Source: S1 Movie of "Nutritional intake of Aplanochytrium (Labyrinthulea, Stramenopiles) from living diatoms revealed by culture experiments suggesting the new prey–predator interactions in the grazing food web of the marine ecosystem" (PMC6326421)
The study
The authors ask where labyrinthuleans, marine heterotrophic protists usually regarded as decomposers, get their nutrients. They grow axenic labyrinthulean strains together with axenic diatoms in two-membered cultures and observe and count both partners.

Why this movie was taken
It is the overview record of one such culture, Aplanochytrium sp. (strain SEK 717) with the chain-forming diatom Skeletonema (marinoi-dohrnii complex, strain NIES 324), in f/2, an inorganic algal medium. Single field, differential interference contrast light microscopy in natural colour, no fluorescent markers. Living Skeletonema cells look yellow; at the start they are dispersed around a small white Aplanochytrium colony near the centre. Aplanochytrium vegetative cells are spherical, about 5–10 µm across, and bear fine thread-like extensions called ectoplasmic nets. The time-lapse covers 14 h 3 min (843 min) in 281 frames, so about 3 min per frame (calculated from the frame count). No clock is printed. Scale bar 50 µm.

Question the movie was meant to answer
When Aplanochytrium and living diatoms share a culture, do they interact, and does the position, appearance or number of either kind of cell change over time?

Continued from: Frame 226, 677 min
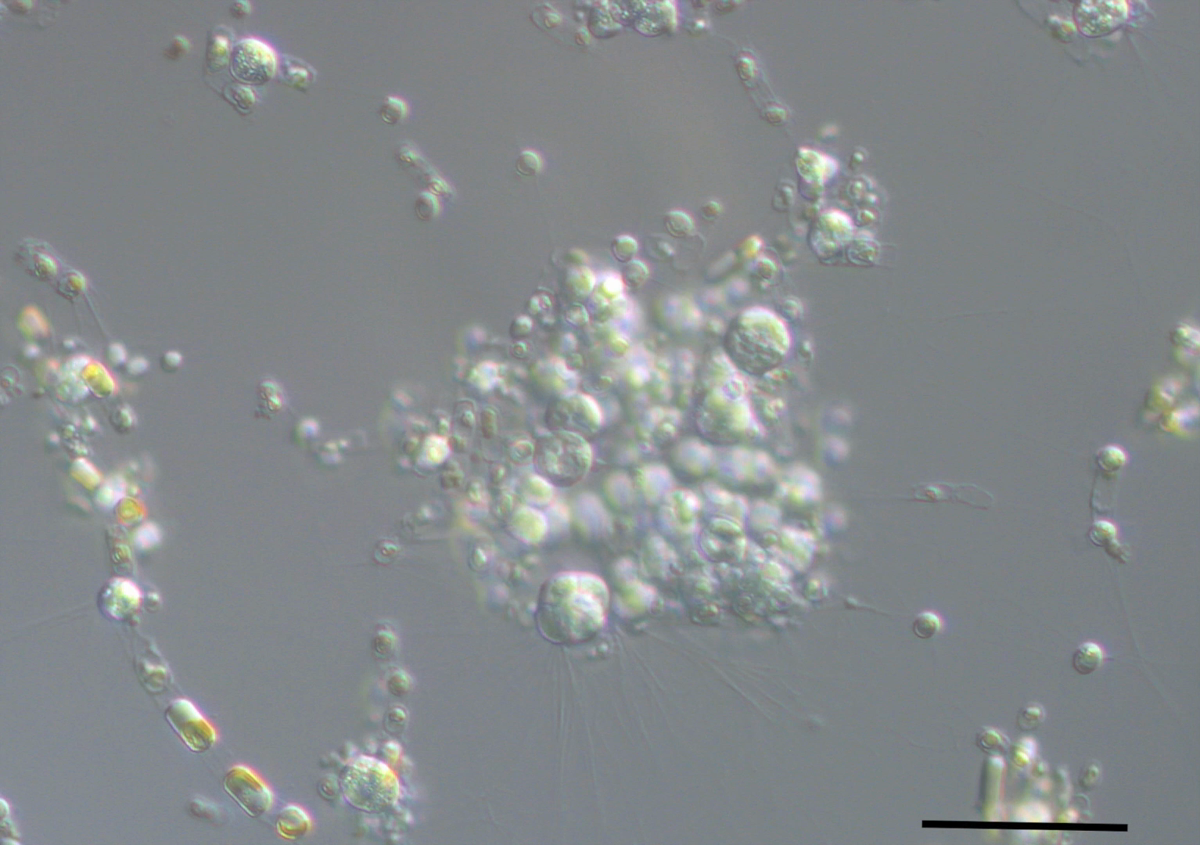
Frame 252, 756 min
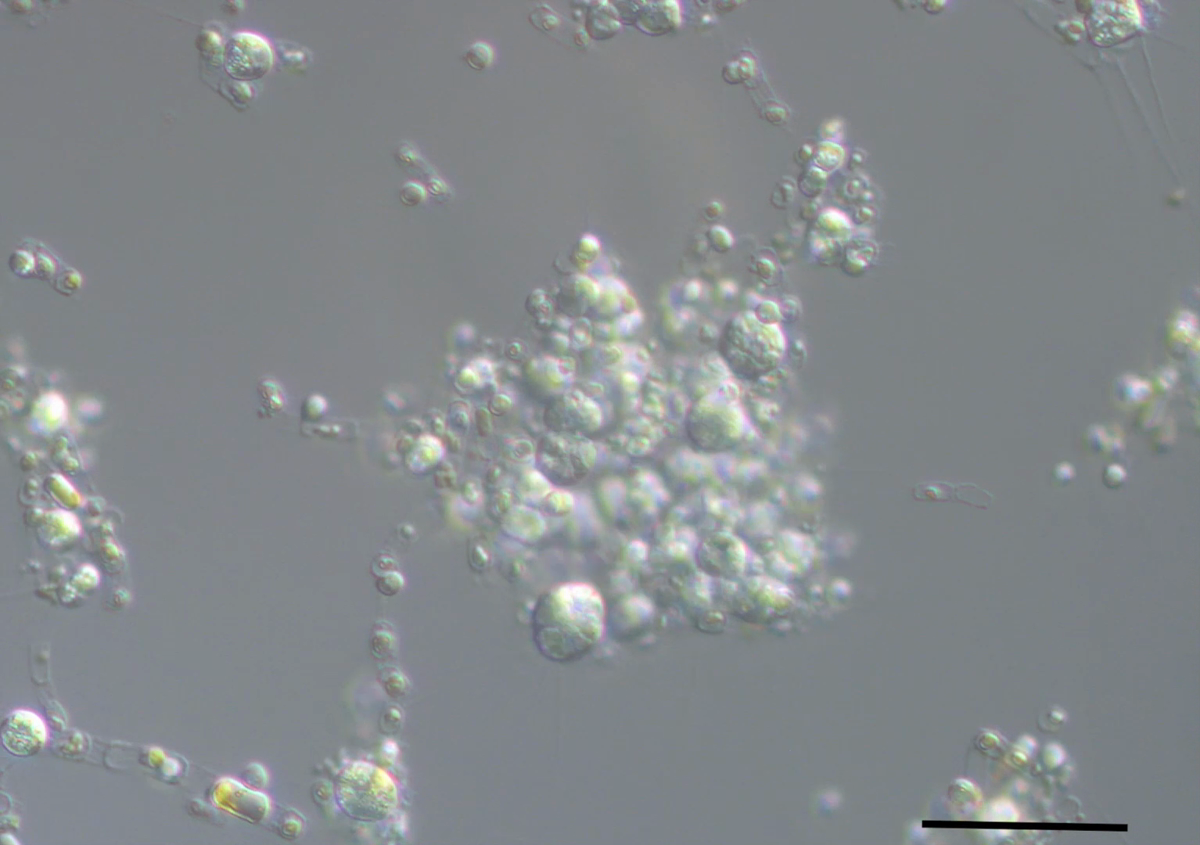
*Aplanochytrium* is now sending out a second wave of small spheres, and they are working through the last pigmented *Skeletonema*. Blurred spheres leave the colony's lower left at 686 min and reach the body there; from 692 another loose group spreads below the colony, over the fan of nets. They scatter tens of micrometres, and by 756 that area is empty and its threads are no longer visible. They are probably daughters gliding out on nets, though their release is not seen and the large body at the colony's base does not open, while finer lines begin to divide it.

The former four-cell chain loses its end cell by 683. The next victim is yellow at 717 and shrunken at 720, when the nearest approaching sphere is still roughly 20 µm away, linked by a thread; a sphere lies on the emptied wall only from about 747. Its neighbour survives to 756 despite adjacent spheres, so contact still does not mean instant collapse.

The granular *Aplanochytrium* body at the chain's upper end parts from the left-hand clump by 689 and carries that end roughly 40 µm away, mostly by 705, along threads leading off-field. The clump keeps only one clearly yellow cell. On the right flank, the two spheres leave their emptied rod, consistent with moving on after feeding.

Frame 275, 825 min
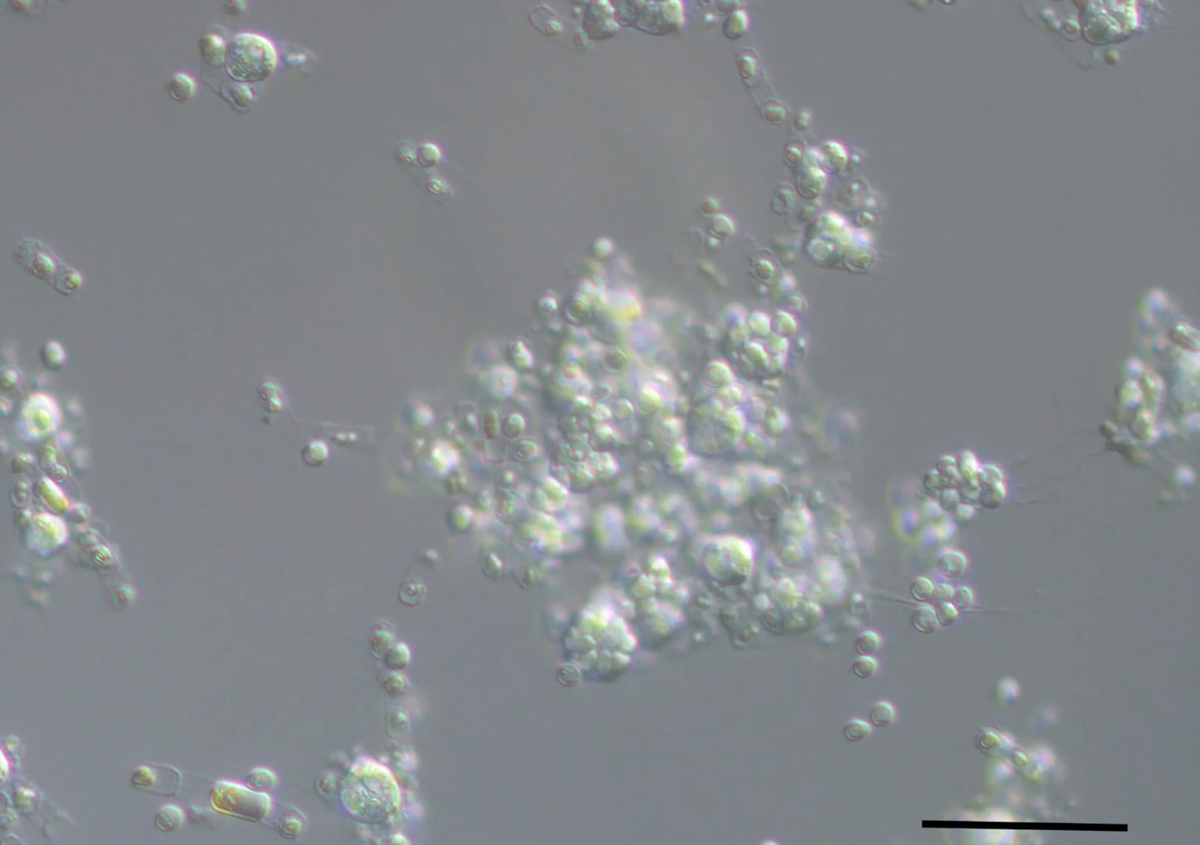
*Aplanochytrium* is converting its meal into offspring, and cleavage now runs to completion in view. The large body at the colony's base, about 17 µm across and already lobed, is crossed by fine facets at 774 min, cut more deeply from 789 and is a cluster of spheres about 4 to 5 µm wide by 825. The granular body at the upper right also becomes coarsely faceted, then resolves into separate spheres, and at least one on the left does the same. This fits sporangia that grow on absorbed food and then cleave into many crawling aplanospores, which in aplanochytrids are released as small single cells [PMC13685785]. Others, including the body at lower left, have not resolved into spheres, so maturation is staggered.

Spheres were already leaving the right flank by 768 to 780 min and scattering tens of micrometres, so they came from other parents. After 813 min compact clusters emerge there, with fine threads radiating from them; these are probably sibling groups laying their own nets.

Two *Skeletonema* cells stay yellow, at lower left and in the left-hand clump, despite adjacent spheres. Dispersal therefore coincides with nearly exhausted local prey, though whether scarcity triggers it is a guess.

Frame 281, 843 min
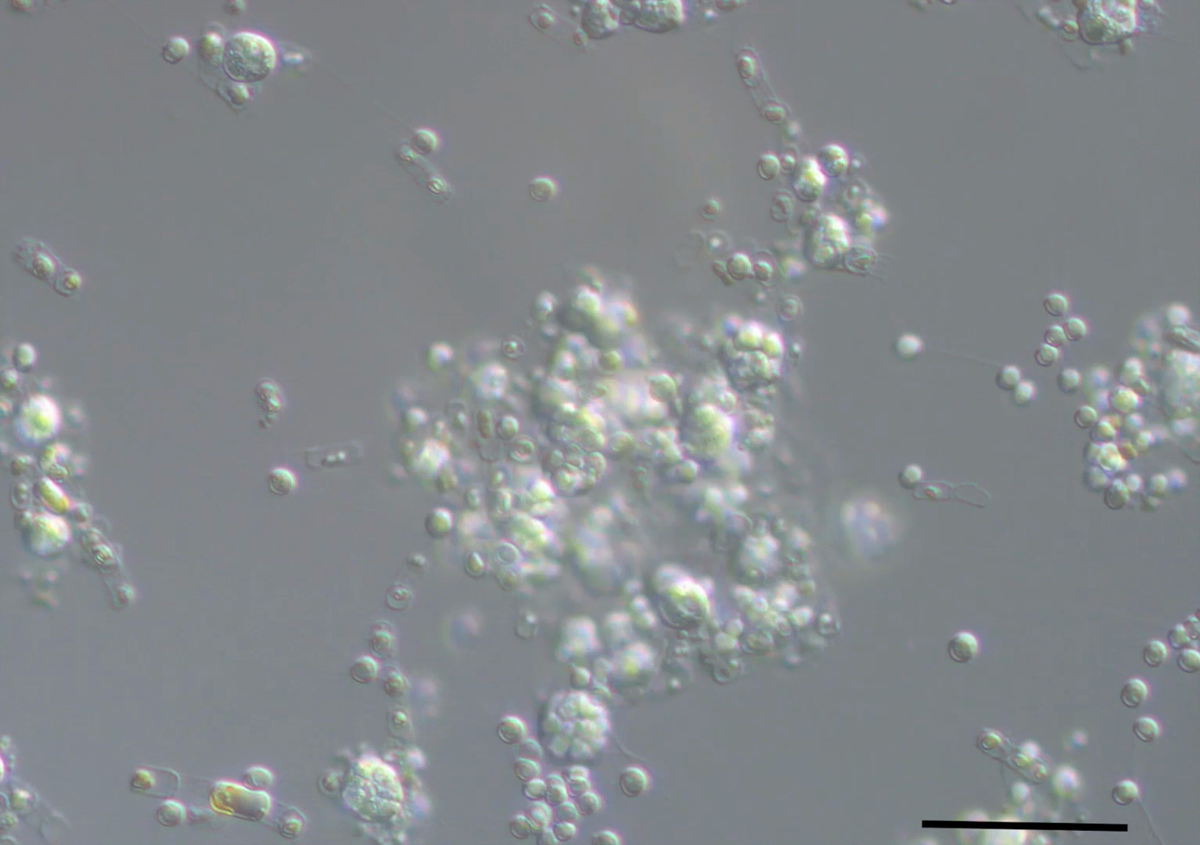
*Aplanochytrium* ends the record in full dispersal. The two right-flank clusters loosen, merge into a column by 831 to 834 min and travel outward together, covering roughly 35 to 40 µm in 15 min. Many reach the right-edge clump, while others spread below it, so these clusters were in transit, not settling. A taut thread runs toward them at 828 min, and later spheres trail or share threads, supporting gliding on nets.

At the colony's base, spheres emerge from 831 min, and a dozen or more lie below by 843. A finely faceted body about 16 µm across remains beside them; it may be a partly emptied sporangium or a second one exposed by the first's release. The lower-left body, still whole before, is now furrowed.

The two yellow *Skeletonema* cells persist. Overall, living diatoms were gathered or reached, emptied one by one, and followed by *Aplanochytrium* multiplication. This makes predation the best reading, although nutrient uptake itself was never seen.

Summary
*Aplanochytrium* works this field with ectoplasmic nets that apparently serve for capture, feeding and gliding. From about 36 to 211 min, the central colony and its mobile satellite groups gather *Skeletonema* cells and chains, often past neighbours that stay still. Fine threads, probably net bundles, become visible at 93 to 96 min. Between 178 and 190 min one group moves to a thread-linked pair and carries it off, so threads may be routes as well as tow lines. Prey stay pigmented at first.

From about 220 to 240 min, diatoms are emptied one at a time: first captives at the colony margin, then from about 285 min distant cells, both where nets reach them and where *Aplanochytrium* cells travel to them. Isolated cells shrink within about 3 to 6 min, leaving transparent silica walls and small remnants. By 602 min most of the territory is depleted while the *Aplanochytrium* bodies are larger, probably built from diatom carbon because f/2 offers little organic food.

Small spheres disperse from 608 min. One large body, lobed since about 570 min, and others are cut into progressively finer parts and resolve into clusters of spheres by 825, consistent with sporangia releasing crawling spores, and these spread until 843 min.

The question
The movie clearly shows interaction and changes in position and appearance. Between 0 and 211 min, dispersed living diatoms gather around *Aplanochytrium*. Between 211 and 602 min, the strongly yellow area in the field falls by nearly four fifths, and by 843 min only two clearly yellow cells remain. Prey left behind, reversals and visible threads argue against flow; abrupt, staggered collapse argues against general senescence.

Number is answered partly. Living *Skeletonema* plainly decline, and cleavage followed by release shows *Aplanochytrium* multiplying, but the open field and deep mound prevent reliable counts. In a separate study, aplanochytrids grown with *Skeletonema* increased while the diatom fell sharply by day 3 [PMC13685785]. One culture without a diatom-only control, and no view of nutrient uptake, make predation the best reading rather than proof.

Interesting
1. Attachment and killing are separable. The right-hand pair is tethered by 96 min, yet its outer cell empties only at about 295 to 300 and its inner cell at about 310; linked chain cells fail individually. In contrast, two diatoms collapsed within about 3 min of being reached by *Aplanochytrium* at 446 and 470 min. The lag could reflect time to breach each wall, net thickness or diatom resistance. The variable lag is well supported, its cause unknown, and the early tether was not visible throughout. Test: label nets and diatom membranes, and image single contacts with viability dyes.

2. Tension may decide who moves. At 102 min the colony shifts 5–7 µm toward a stationary tethered pair, suggesting that nets pull both ends and adhesion selects the mover; at 181 min a group travels to its tethered prey before both leave. Nets of labyrinthulomycetes contain an actin cytoskeleton [PMC12221091]. Moderately sure. Test: sever threads by laser, vary surface adhesion, and inhibit actin.

3. Spore release is staggered, in waves, and spheres sometimes travel together, as on the right flank at 831–843 min. Dispersal coincides with prey exhaustion, so hunger might trigger it, or sporangia may simply mature on a clock. The coincidence is clear, causation a guess. Test: add fresh diatoms before cleavage and compare release times; track sibling paths with labelled nets.

